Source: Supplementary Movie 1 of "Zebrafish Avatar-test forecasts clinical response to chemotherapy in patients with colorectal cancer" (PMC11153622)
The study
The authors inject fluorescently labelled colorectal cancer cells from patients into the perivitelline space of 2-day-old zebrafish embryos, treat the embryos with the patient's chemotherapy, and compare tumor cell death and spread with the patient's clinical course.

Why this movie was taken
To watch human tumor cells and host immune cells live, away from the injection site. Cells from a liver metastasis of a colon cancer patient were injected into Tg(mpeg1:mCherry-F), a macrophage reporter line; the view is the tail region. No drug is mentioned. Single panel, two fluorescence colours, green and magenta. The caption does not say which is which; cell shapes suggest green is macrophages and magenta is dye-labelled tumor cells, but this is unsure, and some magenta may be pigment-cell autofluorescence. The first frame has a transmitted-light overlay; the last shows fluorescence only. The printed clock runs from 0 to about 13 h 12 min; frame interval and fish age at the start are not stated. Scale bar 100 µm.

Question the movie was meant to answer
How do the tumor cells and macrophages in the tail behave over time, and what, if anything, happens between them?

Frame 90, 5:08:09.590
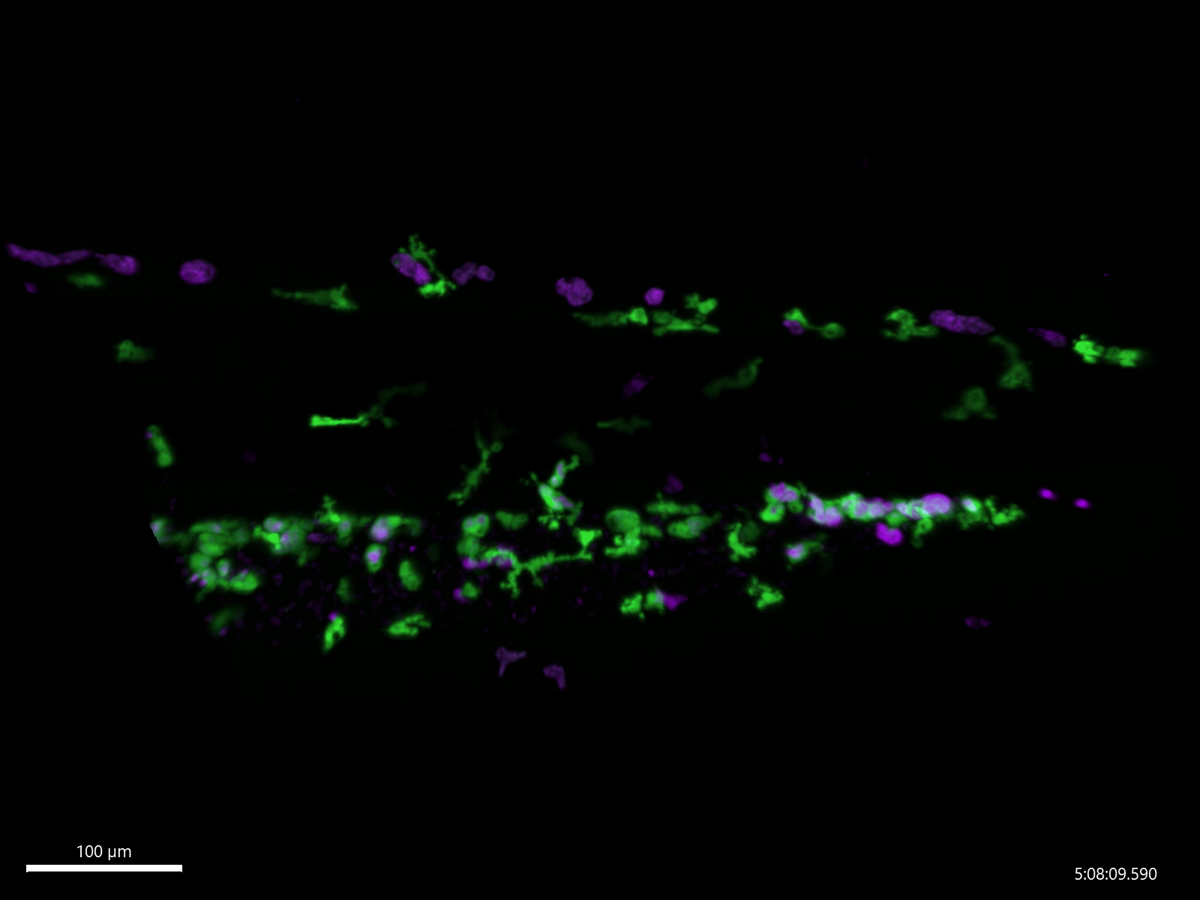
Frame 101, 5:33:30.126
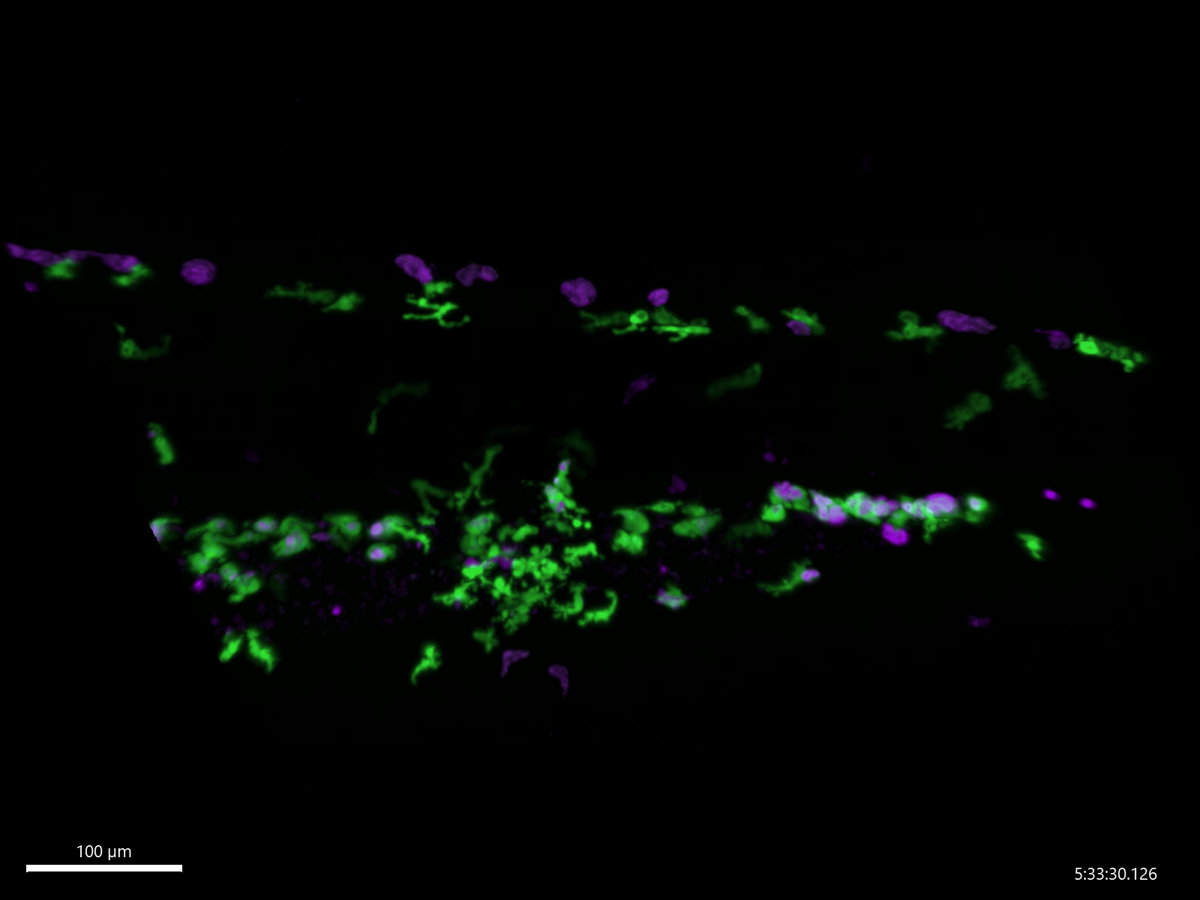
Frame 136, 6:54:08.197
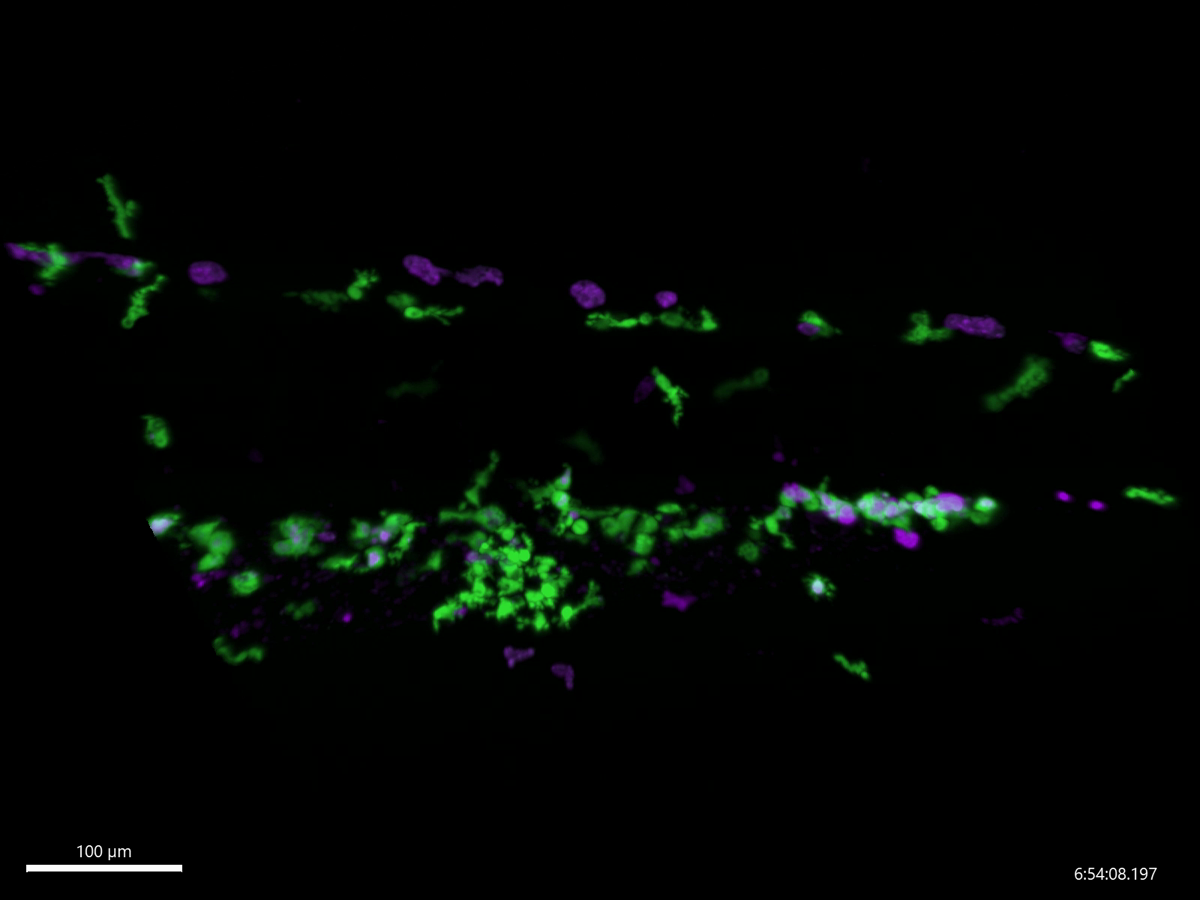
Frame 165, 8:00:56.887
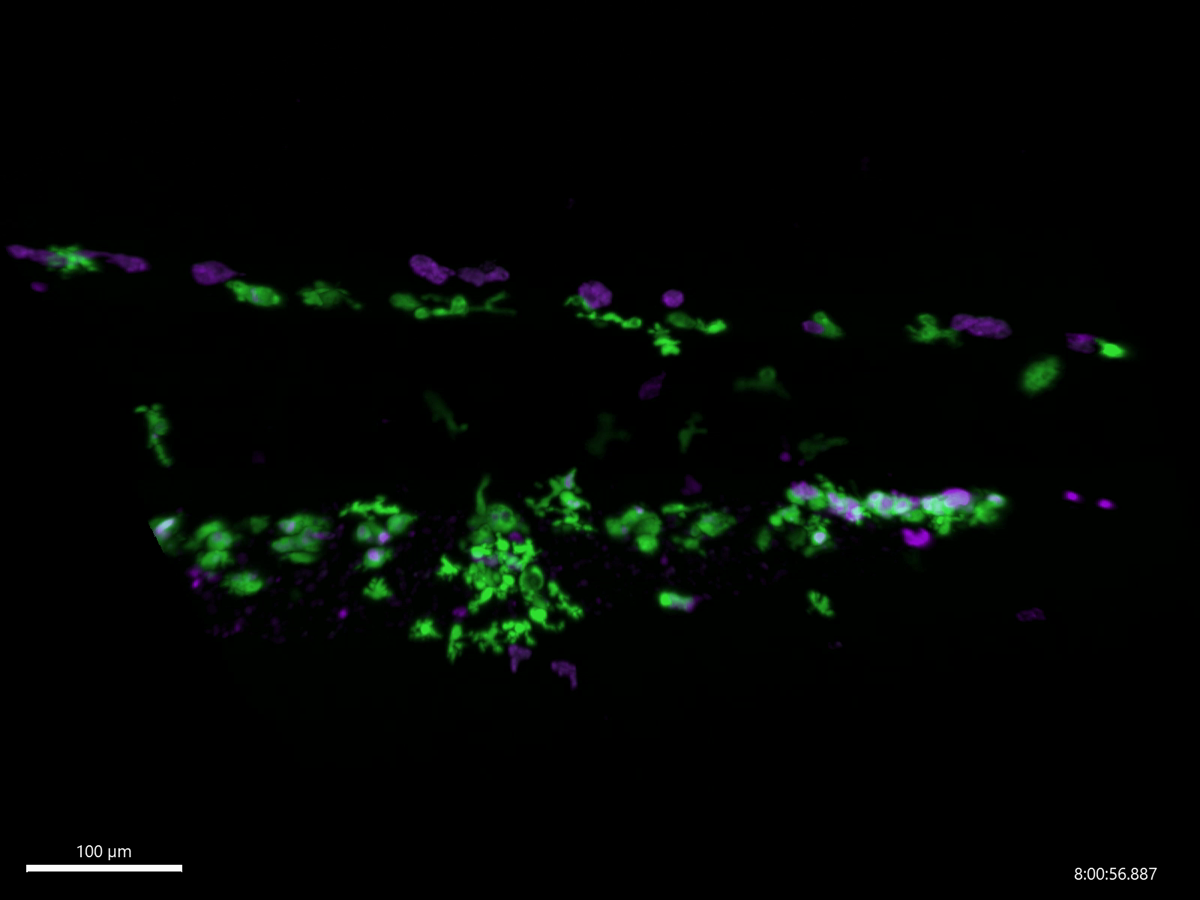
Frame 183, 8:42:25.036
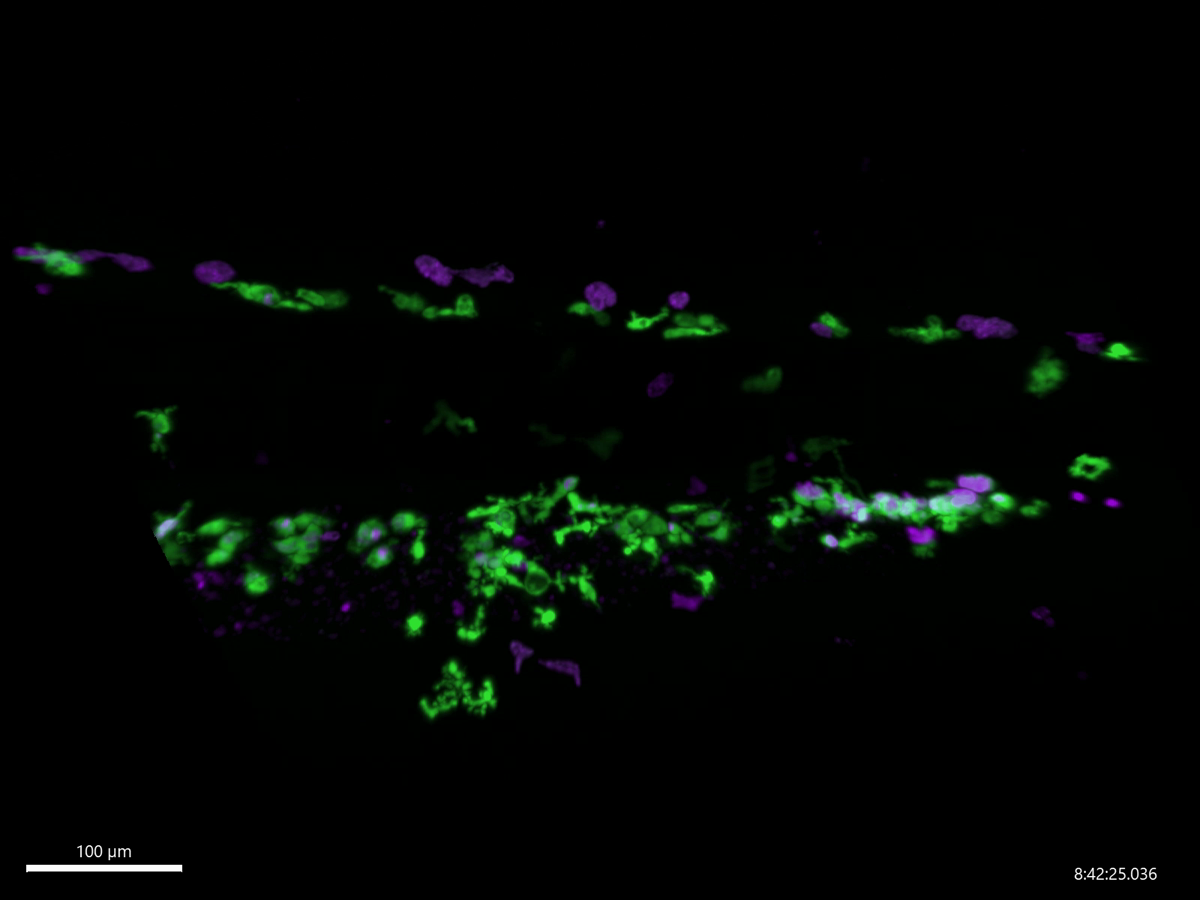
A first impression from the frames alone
Macrophages swarm from several directions onto one site with no obvious dye-labelled target, then disperse. Seen: scattered branched macrophages form a chain from about 5:03, a tangled group about 100 µm long by 5:33, and a packed lobed mass by 6:54. The mass loosens from about 7:30. Little dye is seen inside it, and the dye-positive patch at its edge survives. Known: swarming with self-amplifying recruitment is best described for neutrophils, and macrophages can gather at dying cells or microlesions. Inference: an abrupt local cue arose in unlabelled host tissue, a vessel or a dye-poor dying cell, and was then cleared or shielded. The main tumour cluster draws no comparable swarm, so the cue is not simply tumour presence. Phototoxic or mounting damage is also possible, since imaging changes at frame 35.

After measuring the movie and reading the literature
Macrophages swarm around a hidden unlabelled core
In the tail of one zebrafish carrying human cancer cells, many macrophages rushed to one spot within about half an hour and packed together beside a dyed cell that partly broke up, and as they loosened a macrophage with a huge, slowly shrinking vacuole was seen at the centre.

The cause of this event could not be tested: there is one fish, no death, vessel or neutrophil marker, no single z-planes and no uninjected control. What can be measured is the gathering itself.

About five hours into the recording, macrophages that had been wandering through the lower tail rushed to one place. Their cover within 25 um of it rose from almost nothing to about 700 um2 in roughly half an hour and peaked near 1,260 um2. Movement toward the site averaged 1.2 um/min at onset, against zero before, and neither of two control points showed it. The flanks emptied as the centre filled, although green area in the whole field also rose. No other site gathered macrophages as strongly.

The first reader thought the dyed patch at the edge survived. It was only partly so. A macrophage crawled over the patch as the event began, and a chain of cells extended from it. Its bright area fell from 451 to 290 pixels in about 23 minutes and to 159 at the lowest, then partly recovered as round pieces; a dyed neighbour did not fall in that period. One end had begun to dim earlier. Whether it is a tumour cell or a dye-laden host cell is unknown.

The swarm's centre lies about 20 um from the patch. A dark hole recurs there in 26 of 53 frames, well above a random-shift expectation. As the crowd loosens, a macrophage with a 13-14 um vacuole is seen at that position. The vacuole holds its size for about two hours, then shrinks to about 7-8 um. The link between hole and vacuole is not secure: the hole is missing from 27 of 53 frames, nearly so just before the vacuole appears, and is smaller. Macrophage cover also began to fall before the vacuole was visible, so it need not have ended the swarm.

The likeliest account is that a damaged or dying cell drew the macrophages and that one enclosed a dye-poor target. The enclosure is inferred; the vacuole may be fluid. A lesion from imaging or mounting remains possible, and a smaller ventral cluster later fits either account.

The authors told reviewers that some tumour cells persist while others are phagocytosed. I found no mention of a swarm in the passages and figures opened. Pioneer-led swarming is known for zebrafish neutrophils, and vacuolated phagocytes clearing dead cells are familiar. This is a new, clear case of a known kind, in one fish. A neutrophil line, a cell-death reporter and uninjected imaged siblings would settle its cause.

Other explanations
1. The dyed patch (tumour cell, or dye-laden host cell) is the main target. For: first contact and dye loss coincide with onset; a brief dye-containing ring at frames 128-132. Against: swarm centroid and hole lie about 20 um away; some dye persists. About 0.35; overlaps with the best explanation.
2. Phototoxic, mounting or vessel microlesion in host tissue. For: long imaging, a second cluster nearby, no uninjected control. Against: one focal onset 2 h after the imaging change in an evenly imaged field. About 0.25, not excluded; it may also be why the target died.
3. Macrophages cloak a lesion without engulfing it. For: packing then loosening. Against: the vacuole at the centre. About 0.15.
4. Unlabelled microbe or debris. No evidence either way; about 0.05.
5. Chance overlap or random patrol. Against: inward bias only at onset, 0 of 2 control centres, flanks emptied. <0.03.
6. The vacuole is fluid-filled or a degenerating-macrophage vacuole unrelated to the target. For: unlabelled lumen, larger than the earlier hole, hole seen in only half of frames. Against: position match; processes still extended at frame 300. About 0.4.

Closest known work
Nearest opened: PMC8298094 (passages): zebrafish neutrophil swarms around a pioneer cell after tail injury. Same: pioneer, amplification, cluster, resolution. Differs: neutrophils, deliberate wound. Left as new: the same sequence in macrophages, without deliberate injury, with a vacuole left at the centre, in one fish. It cites Uderhardt 2019 (macrophages cloak microlesions), which I did not open and which may be closer.
PMC4073275 (passages): zebrafish phagocytes with large vacuoles clear ablated neurons; no convergent swarm in passages read.
PMC7895829 (passages): same xenograft approach, macrophages recruited to and clearing colorectal cells; no swarm in passages read.
PMC10830131 (passages): long-lived clusters of infected macrophages at 4 days.
Abstract openings only: PMC7372224, PMC3001901, PMC4553390, PMC7411039.

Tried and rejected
Random patrol or overlap: opposed by the inward burst with 0 of 2 control centres positive. Frame-35 change, duplicates or focus as cause: no discontinuity at onset. Patch loss as mere green overlay: linear unmixing over-subtracts under overlay (frame 78), so a threshold above nearly all green spill was used; loss remained but smaller and partly relocation. The 99th percentile of green spill is R=68, so a few threshold pixels may be green. Hole as chance gap: rejected by shift null, but the place was chosen after seeing the vacuole; the null maximum covers the whole swarm. Ring fit: random positions score up to 90, fits at frames 180 and 196 are noisy and fail after 276; it sizes a seen vacuole and does not detect one. No recognisable object in transmitted light. Three searches aimed at macrophage swarms returned no match.

